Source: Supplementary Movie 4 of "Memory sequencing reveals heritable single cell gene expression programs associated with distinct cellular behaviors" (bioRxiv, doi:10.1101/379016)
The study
The authors ask how long differences in gene expression between single cells of a clonal cancer cell line last compared with the cell division time. They combine RNA sequencing of many expanded clones with imaging of individual cells and their relatives.

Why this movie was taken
To follow individual cells of known starting state over days. Human melanoma cells (WM989-A6 line, apparently subclone G3) were labelled live with an antibody against the surface protein AXL (Alexa Fluor 647), sorted by FACS for high AXL, and plated on an imaging surface. No drug treatment is described for this experiment. The movie is a single panel of transmitted light (brightfield, 20x), one image per hour for 8 days 16 hours (208 frames). AXL fluorescence was imaged separately before and after, and is not shown here. The red dots are not fluorescence; they appear to be manual tracking marks on the followed cell or cells. The file's caption gives no details, and no clock or scale bar is visible in the two frames checked.

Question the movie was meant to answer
What becomes of a cell that starts with high AXL, and which cells at the end belong to its lineage, so that their AXL level can be measured again?

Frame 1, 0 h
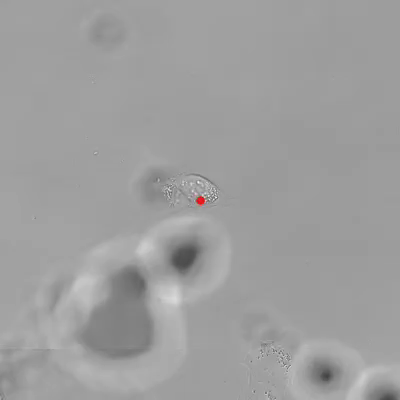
This is a small population of human melanoma cells, sorted for high surface AXL and growing on an imaging surface. AXL is a receptor tyrosine kinase that binds GAS6 and feeds survival and migration signalling. In other work on melanoma, high AXL often goes with a less differentiated, drug-tolerant state, and in this line such cells are rare although the population is clonal. The state is therefore thought to rest on regulation rather than a private mutation, and it could persist or fade as cells divide. Each division hands the daughters a share of the mother's receptor, mRNA and regulators, so following a lineage tests whether the state is actively renewed or lost over generations.

At the start, the founder has settled and flattened onto the surface, but it may not be alone. The mark lies at the edge of a sharply focused oval body, probably largely a nucleus with its nucleoli, and a fine line separates this from a more granular region on its far side, so two cells may be pressed together. Granules, likely vesicles and organelles, cluster at the ends. Nothing here is in mitotic rounding, which suggests interphase. Another thinly spread, granular cell lies away from it. The dark, haloed bodies nearby are probably rounded cells or clumps sitting above the focal plane, and whether they are alive cannot be judged yet. Brightfield does not show AXL, so the founder's high level is known only from the sort.

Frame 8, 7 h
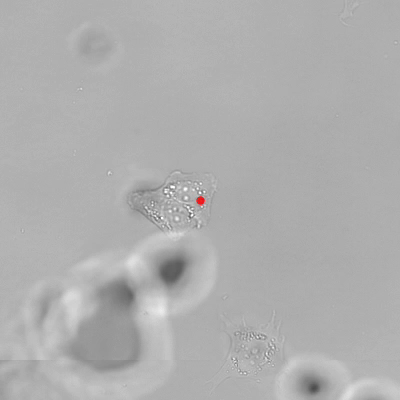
The founder and a partner cell flatten and stay pressed together, turning a compact spindle into a broad pair with thin lamellae at its free edges. Actin-driven protrusion and new adhesions probably do this, as cells recover from sorting. Two nuclei with prominent nucleoli are now clear, each edged by vesicles, and the cells shift from side by side to one above the other, so they are motile while in contact.

A boundary between two bodies is already clear by 1 h, and no mitotic rounding is seen in any hourly frame, so the pair predates this interval. At 3 h the pair briefly contracts into a spiky, compact shape before respreading as two cells. They could be sisters from a very recent division or chance neighbours, and a binucleate cell is not fully excluded.

The distant cell has also spread, with fine processes around a central nucleus. The haloed bodies keep their shapes for seven hours, so they are more likely inert, out-of-focus material than living cells.

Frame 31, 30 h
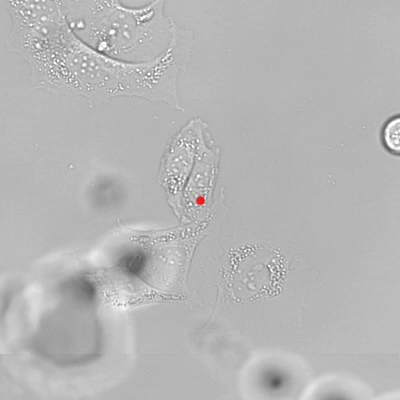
The founder and its partner crawl around each other until about 22 h, trading places without losing contact, then pull apart, with thin processes drawn out between them at 26 h as trailing adhesions release slowly. This separation argues against the binucleate reading in the earlier note.

Both cells then divide. The marked cell is a refractile sphere at 27 h and two abutting spheres at 28 h, and by 30 h its daughters have flattened flank to flank along a sharp boundary. The partner is still stretched at 27 h, a sphere at 28 h and a pair beside the haloed bodies at 29 h. Rounding, cleavage and respreading thus take only about three hours. Dividing within an hour of each other suggests that founder and partner were themselves sisters, because sister cells tend to have similar cycle lengths in many cell types [PMC7018508], but chance neighbours are not excluded. Each daughter inherits a share of its mother's AXL and regulators, which brightfield cannot show.

Large, vesicle-rich cells have migrated in from outside, and the distant cell has crawled closer and spread, so proximity no longer identifies kin. The view follows the marked cell, so the haloed bodies' drift is not their own movement.

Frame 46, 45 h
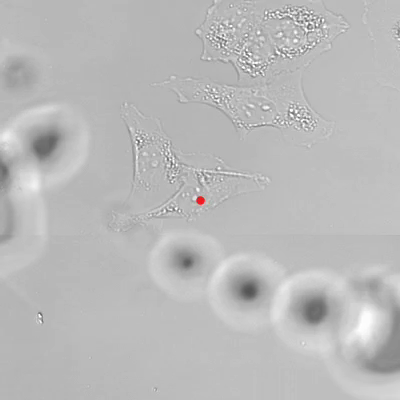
The two daughters of the marked cell behave as independent, motile cells, then come back together. By 32 h they slide apart, and by 35 h the marked cell and a neighbour, probably a daughter of the partner, are both drawn into long tails ending beside the haloed bodies, likely held by adhesions that have not yet released. By 38 h the marked cell has become compact with short processes, so the tail was probably pulled in by actomyosin contraction. Meanwhile its sister crawls back, touches it at 36 to 37 h and passes to its other flank.

From 42 h the sisters circle each other in one direction, about half a turn by 45 h, when the sister lies across the marked cell. No rounding of either appears in the hourly frames, so this is interphase migration. Following both nuclei from hour to hour keeps the kinship secure, although contacts with other cells form and break within hours.

Cells crawl beneath the haloed bodies without moving them, supporting the inert reading. A refractile round cell pinches at 38 to 39 h, becomes spherical again by 40 h and splits into two abutting bodies at 43 h. No sphere remains at 44 h, so after a probably false start it divides and flattens.

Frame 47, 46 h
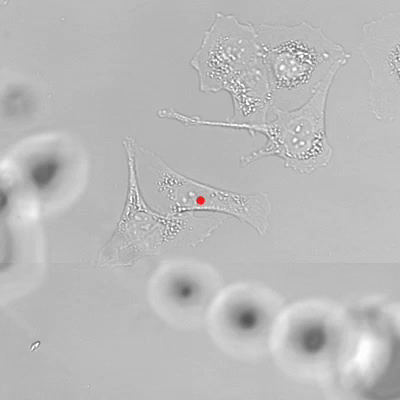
The marked cell and its sister are still crawling in interphase, pivoting around each other in the same direction as in the preceding hours; nucleoli remain visible in both, so neither is in mitosis. Measured against the inert haloed bodies, each cell body moves about one nuclear length in the hour, in opposite directions. The sister's former upper tip stays in place and becomes a thin tail as its nucleus shifts toward the haloed bodies. The marked cell keeps its far end spread in a lamella. This continuity makes an exchange of identities between these two frames less likely, although their overlap leaves some doubt.

The nearby cell, probably a daughter of the founder's partner, shows the same cycle more clearly: its nucleus and granules advance into the broad front while the opposite process thins to a long tail, its tip still anchored. Myosin II contraction probably moves the body forward faster than rear adhesions release. These shapes show strong motility, but cannot tell us whether AXL is still high.

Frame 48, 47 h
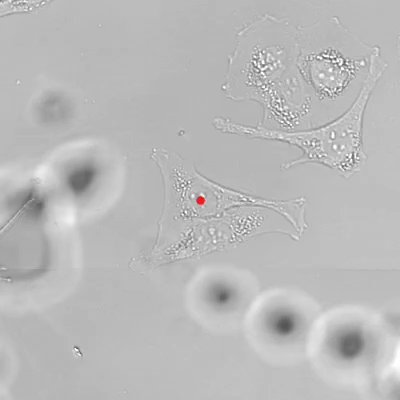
The marked cell and its sister keep sliding past each other in interphase, with nucleoli still visible in both. Measured against the inert haloed bodies, the two nuclei move about one nuclear length in opposite directions. The marked cell's far lamella stays in place but narrows into a thin, forked tail, so that end has changed from a protrusion to an anchored rear while the body moves away. The sister sends a thin lamella alongside that tail, and its own upper tail is no longer distinct, probably retracted or overlapped by the marked cell.

The displacements alone would fit an exchange of places almost as well, and granules now flank the sister's nucleus much as they flanked the marked cell's. The anchored tail favours the mark, and so does the direction of turning: the assigned nuclei continue the rotation seen in every hour since 42 h, whereas swapped nuclei would have to reverse it.

The nearby cell shortens its long tail while its nucleus barely moves, so the tip has probably lost some adhesion and been pulled in by actomyosin.

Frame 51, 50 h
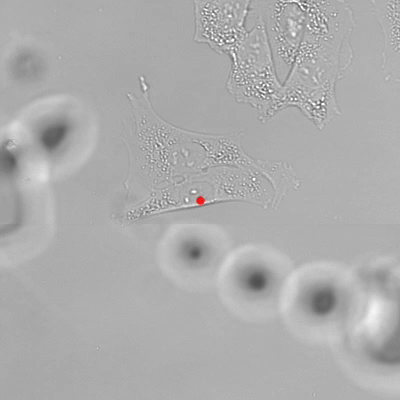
The marked cell and its sister trade places, going about half a turn around each other without separating. Both keep visible nucleoli, so this is still interphase migration. Measured against the inert haloed bodies, the sister's nucleus moves away from them by 48 h while the marked nucleus drops back. At 49 h the sister sends an arm across to the marked cell's old anchorage, and by 50 h its body fills that side, while the marked cell lies stretched along the border nearest the bodies. Its straight, high-contrast edge is probably a taut actomyosin bundle.

The last step is the riskiest for the lineage, since a swapped assignment would need similar displacements. However, every hourly step since 42 h turns the pair the same way, more than one full circle in all, and a swap would break that sense. The marked nucleus also still shows two prominent nucleoli and the sister's several, which modestly supports the mark.

The nearby cell's tail thins at 48 h and is gone by 50 h, supporting adhesion release followed by contraction, and the cell packs against its neighbours.

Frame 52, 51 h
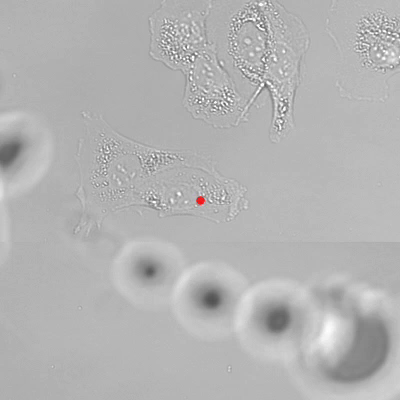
The marked cell and its neighbour end their rotation and begin to move apart, still overlapping and still in interphase. Measured against the inert haloed bodies, the marked nucleus advances about one nuclear length away from the neighbour and the bodies, while the neighbour's shifts about half as far the other way. The marked cell's front hardly advances: its nucleus and granules move into lamella that was already spread, and its long rear process is gone or hidden beneath the neighbour. Its straight, high-contrast edge has disappeared, so the probable actomyosin bundle has likely relaxed as rear adhesions released. The fine spikes left near the old anchorage are probably retraction fibres. Swapped identities would now require larger displacements, and the marked nucleus keeps its two prominent nucleoli, so the assignment from 50 h to 51 h is fairly secure.

In the nearby cluster, one cell moves its nucleus away while its tip stays fixed, drawing out a granule-filled tail and, apparently, a second thin process still attached beside its neighbour. Packing there is therefore only transient.

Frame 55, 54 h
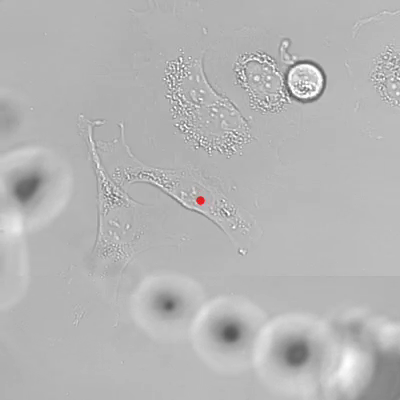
The nearby cell that had packed into the cluster rounds up, probably entering mitosis. At 53 h it is still a long, flat spindle with visible nucleoli and a granule-filled tail. By 54 h the tail is gone and the body is a refractile sphere. CDK1-driven adhesion disassembly and cortical actomyosin tension with osmotic swelling are the likely causes. The curled thread on the sphere is probably left from its far process. Death or detachment could look similar, so only two daughters would settle it. Followed back hour by hour, it is probably a daughter of the founder's partner, born at 29 h, so it would be entering mitosis after about 25 hours.

The marked cell and its sister remain in interphase, with nucleoli visible. The sister withdraws its overlapping arm between 52 and 53 h, so the bodies separate, although processes still approach or touch at 54 h. Measured against the inert haloed bodies, the marked nucleus moves about one nuclear length away, while the sister's shifts the other way and its opposite end thins into a tail. The marked cell's concave, high-contrast edge returns, suggesting renewed tension. This gradual separation makes its identity safer.

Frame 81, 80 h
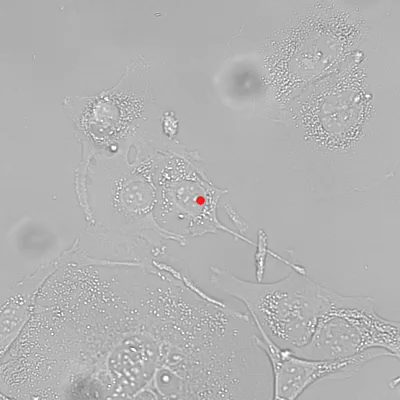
The marked cell divides again. By 58 h it has pulled in its long processes and become a compact, refractile oval, at 59 h it is two abutting bodies, and by 61 h both daughters are flat side by side, the unmarked one settling just below. This comes 31 h after its birth. Its sister, the cell it had circled, rounds at 56 h and has split by 58 h, so two sisters finish their cycles about an hour apart. The cluster cell rounded at 54 h also cleaves, at 55 h; one daughter flattens at once and the other stays rounded for several hours.

The marked cell then migrates in interphase. At 76 h it trails a long process on one side and spreads a lamella on the other. By 80 h it has moved back, its only long tail now on the opposite side, so its polarity has probably reversed. It now rests against another cell, kinship unknown.

A giant cell spreads between 58 and 63 h over nearly empty ground, its oversized nucleus packed with nucleolus-like bodies beside round compartments, perhaps micronuclei or vacuoles. It is probably polyploid. A large rounded cell at that edge at 58 h suggests failed cytokinesis, though it may simply have crawled in.

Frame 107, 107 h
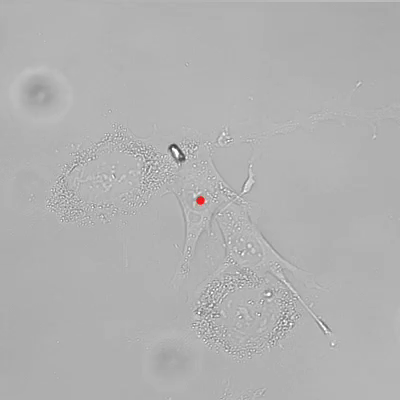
The marked cell divides for a third time and then migrates out of the giant cell's territory. It is a narrow spindle until 85 h, a smooth sphere at 86 h and two abutting spheres at 87 h, 28 h after its last division. By 88 to 89 h it lies flank to flank with its slender sister. Contact loosens by 92 h, and at 93 h the marked cell stands alone as a compact, refractile spindle, probably contracted after releasing its adhesions. By 97 h it has respread with branching processes. At 107 h it is flat between a smaller cell and two large, vesicle-ringed cells, with concave edges under tension and a tapering process.

Other cells are cycling too. The cell touching the marked one at 80 h stays in interphase, but one just beyond it draws into a body with long retraction fibres at 83 h, is a sphere at 84 h and two daughters by 85 h. Rough-surfaced pairs further off at 88 to 89 h are newly separated daughters: spheres precede them and flat cells replace them, so rough blebbing here need not mean dying.

At 90 h the giant cell pulls in its whole sheet and becomes a sphere at least twice as wide as the marked cell's own at 86 h. That fits a polyploid cell entering mitosis, though its outcome leaves the view.

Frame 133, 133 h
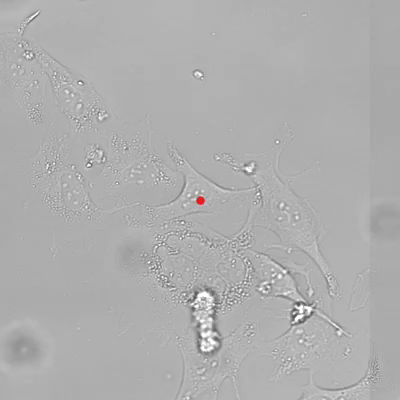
The large, vesicle-ringed cells probably enter mitosis but fail to divide. By 111 h a big, refractile sphere occupies the lower one's place, and by 115 h a single flat cell there holds several nucleus-like compartments in one vesicle ring, still visible at 133 h. Mitotic slippage or failed cytokinesis would explain this, supporting the earlier polyploidy reading. The left cell apparently follows, as a sphere at 116 h and a single ringed cell by 120 h.

The marked cell succeeds where they fail. It contracts to a short, tethered body at 116 h and is a sphere at 117 h, pressed against a second mitotic cell. By 118 h there are four products: two already flattening, one marked and one still carrying the retraction thread, and two spheres from the neighbour. This is about 30 h after the previous division. Because two mitoses finish side by side, the thread is the best sign of which cell is the marked one's sister. By 120 h all four are flat.

By 133 h the marked cell is in interphase, with nucleoli visible and concave edges under tension. A large cell beside it rounds at 127 h and splits at 128 h; its daughters bleb for two hours and then respread. A rough, refractile chain of bodies nearby may therefore be blebbing, dividing cells rather than dying ones.

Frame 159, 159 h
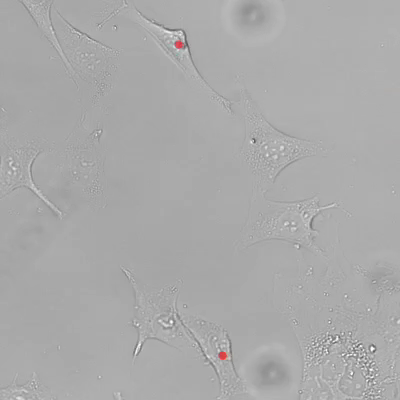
The marked cell divides, and both daughters are now followed. It is a contracted tripod at 142 h and flat again by 146 h. At 147 h it is still attached, with dark inclusions where a small round fragment had been lying against it, perhaps engulfed. At 148 h it has become two abutting, refractile bodies, each with its own mark, and by 149 h both are flat. Rounding and cleavage thus fit within about an hour, 30 h after the previous division. The sisters move several cell lengths apart by 155 h, then keep similar spacing to 159 h. Each inherited a share of AXL and its regulators, but they now occupy different surroundings: one is a taut spindle, the other lies against an unmarked cell.

Neighbours divide too. One rounds at 145 h, is two abutting spheres at 146 h and two flat cells by 147 h. Another, a large sphere at 148 h, splits into at least three bodies at 149 h, and small flat cells lie there by 151 h, which suggests a multipolar mitosis. The multinucleate cell persists undivided, so it tolerates its probable polyploidy.

The rough chain flattens at 138 h into several small cells with ruffled edges, which spread and crawl by 140 h. These cells were alive and reattaching, not dying.

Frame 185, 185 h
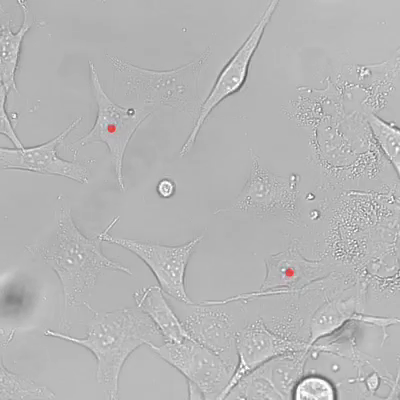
Both marked sisters divide, three hours apart. The lower one is drawn into a taut spindle by 172 h, respreads by 176 h, is a smooth sphere at 177 h and two joined bodies at 178 h, and is flat by 179 h beside a large, vesicle-rich cell. The upper one stays thinly spread from 163 h, is still attached at 180 h, and at 181 h is two abutting, refractile bodies; by 182 h it is flat, with a similar-sized sister nearby. Their cycles last 30 and 33 h, so the sisters stay nearly synchronous despite living in different surroundings, as expected if they inherit shared cell-cycle regulators. Only one daughter of each pair keeps a mark, so a single mark says nothing against a division. The rough, blebbed surface at 181 h reflects late mitosis, when cortical tension often drives blebbing, because the cell respreads within an hour.

Several unmarked cells round up in abutting pairs at 172 h, and flat cells replace them by 176 h. Another, between the two marked cells, rounds and splits at 178 to 179 h. Division is thus crowding the colony. A huge sphere at 176 h is followed by a second ringed giant cell nearby, consistent with a failed division.

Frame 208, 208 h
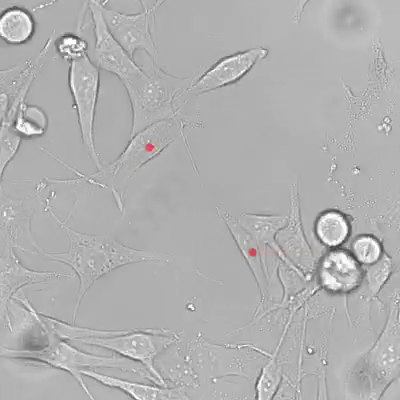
The lower marked cell goes through mitosis again, 27 h after its own last division at 178 h. It is thinly spread until 197 h, narrows by 200 h, is a smooth, refractile sphere at 204 h and two abutting bodies at 205 h. By 208 h a slim, flat marked cell lies beside a similar-sized flat cell, its probable sister. The upper marked cell, 27 h after its own division, has not yet rounded: it stays in interphase, crawling and ending as a flat spindle with visible nucleoli. The two branches are therefore only slightly out of step.

The vesicle-ringed giants fade after 193 h, leaving granular patches that are probably shed membrane or debris, so their tolerance of polyploidy was perhaps overstated, although they could have crawled away. A large cell blebs violently at 191 h and then stays a coarse sphere to 208 h, more than fifteen hours, far longer than the marked cells' mitoses, suggesting mitotic arrest or death.

From the founder, the lower branch has now divided seven times and the upper six. Halving alone would leave roughly a hundredth of the founder's original AXL, so high AXL in these descendants would imply renewed synthesis. Brightfield cannot show it, and the unmarked sisters from each division also belong to the lineage.

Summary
AXL is a surface receptor that a cell must keep making, because each division shares it between the daughters. The sorted melanoma cells attach, spread and crawl by cycles of actin-driven protrusion, adhesion and contraction, and between divisions they stay motile, forming and breaking contacts within hours. The marked cell then divides about every 30 h: it is seen as two daughters at 28, 59, 87, 118 and 148 h. Each time it rounds, cleaves and flattens again within a few hours. One daughter keeps the mark until 148 h, when both are marked; these sisters divide at 178 and 181 h, and the lower branch again at 205 h. The founder's early partner divides at 29 h, an hour after the founder, so it may be a sister. From 42 to 51 h the marked cell and its sister circle each other in interphase. Meanwhile the colony grows from a few scattered, spread cells to a crowded population of mostly slender ones, while some very large cells fail to divide around 111–120 h.

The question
The movie answers the lineage half well. The founder survives, stays motile and keeps cycling, with no sign of arrest. The two marked cells at 208 h lie six and seven divisions from it, and rounding and cleavage are visible at each one. Their most recent unmarked sisters belong to the lineage, and so do the descendants of every earlier unmarked sister, so the marks show only two branches of a larger tree. The weakest links are the close contact at 47–50 h, where a steady direction of rotation supports the mark, and 117–118 h, when the marked cell and a neighbour divide side by side. Six or seven halvings would leave about one or two hundredths of the founder's original receptor, so high AXL at the end would have to be newly made. Brightfield cannot show whether it was, so these frames alone cannot tell memory from loss; the final AXL image is needed.

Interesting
First, relatives keep time. Completed cycles in the marked branches last 27 to 33 h, and sisters finish within one to three hours of each other, at 58 and 59 h and at 178 and 181 h, the second pair after moving far apart. Similar cycle lengths in sisters are known from many cell types and are attributed to inherited regulators [PMC7018508]. Confidence is high for the timing and low for the cause, with only two sister pairs. A FUCCI cell-cycle reporter in many sister pairs, with end-point AXL, would test whether AXL state is shared for as long.

Second, large cells divide badly. Some round up and respread with several nucleus-like compartments (111–120 h), one sphere splits into at least three bodies (149 h), and the giants fade after 193 h. Polyploidy with extra centrosomes would explain this. Confidence is moderate for failed and multipolar division and low for death. Labelled histones and centrosomes with a death dye would test it.

Third, the sisters circle each other in one direction for about one and a half turns between 42 and 51 h before parting. Contact-guided protrusion around a shared adhesion could drive this. Confidence is high for the rotation and low for the mechanism. Comparing sister and unrelated pairs, with a cadherin or actin reporter, would test it.

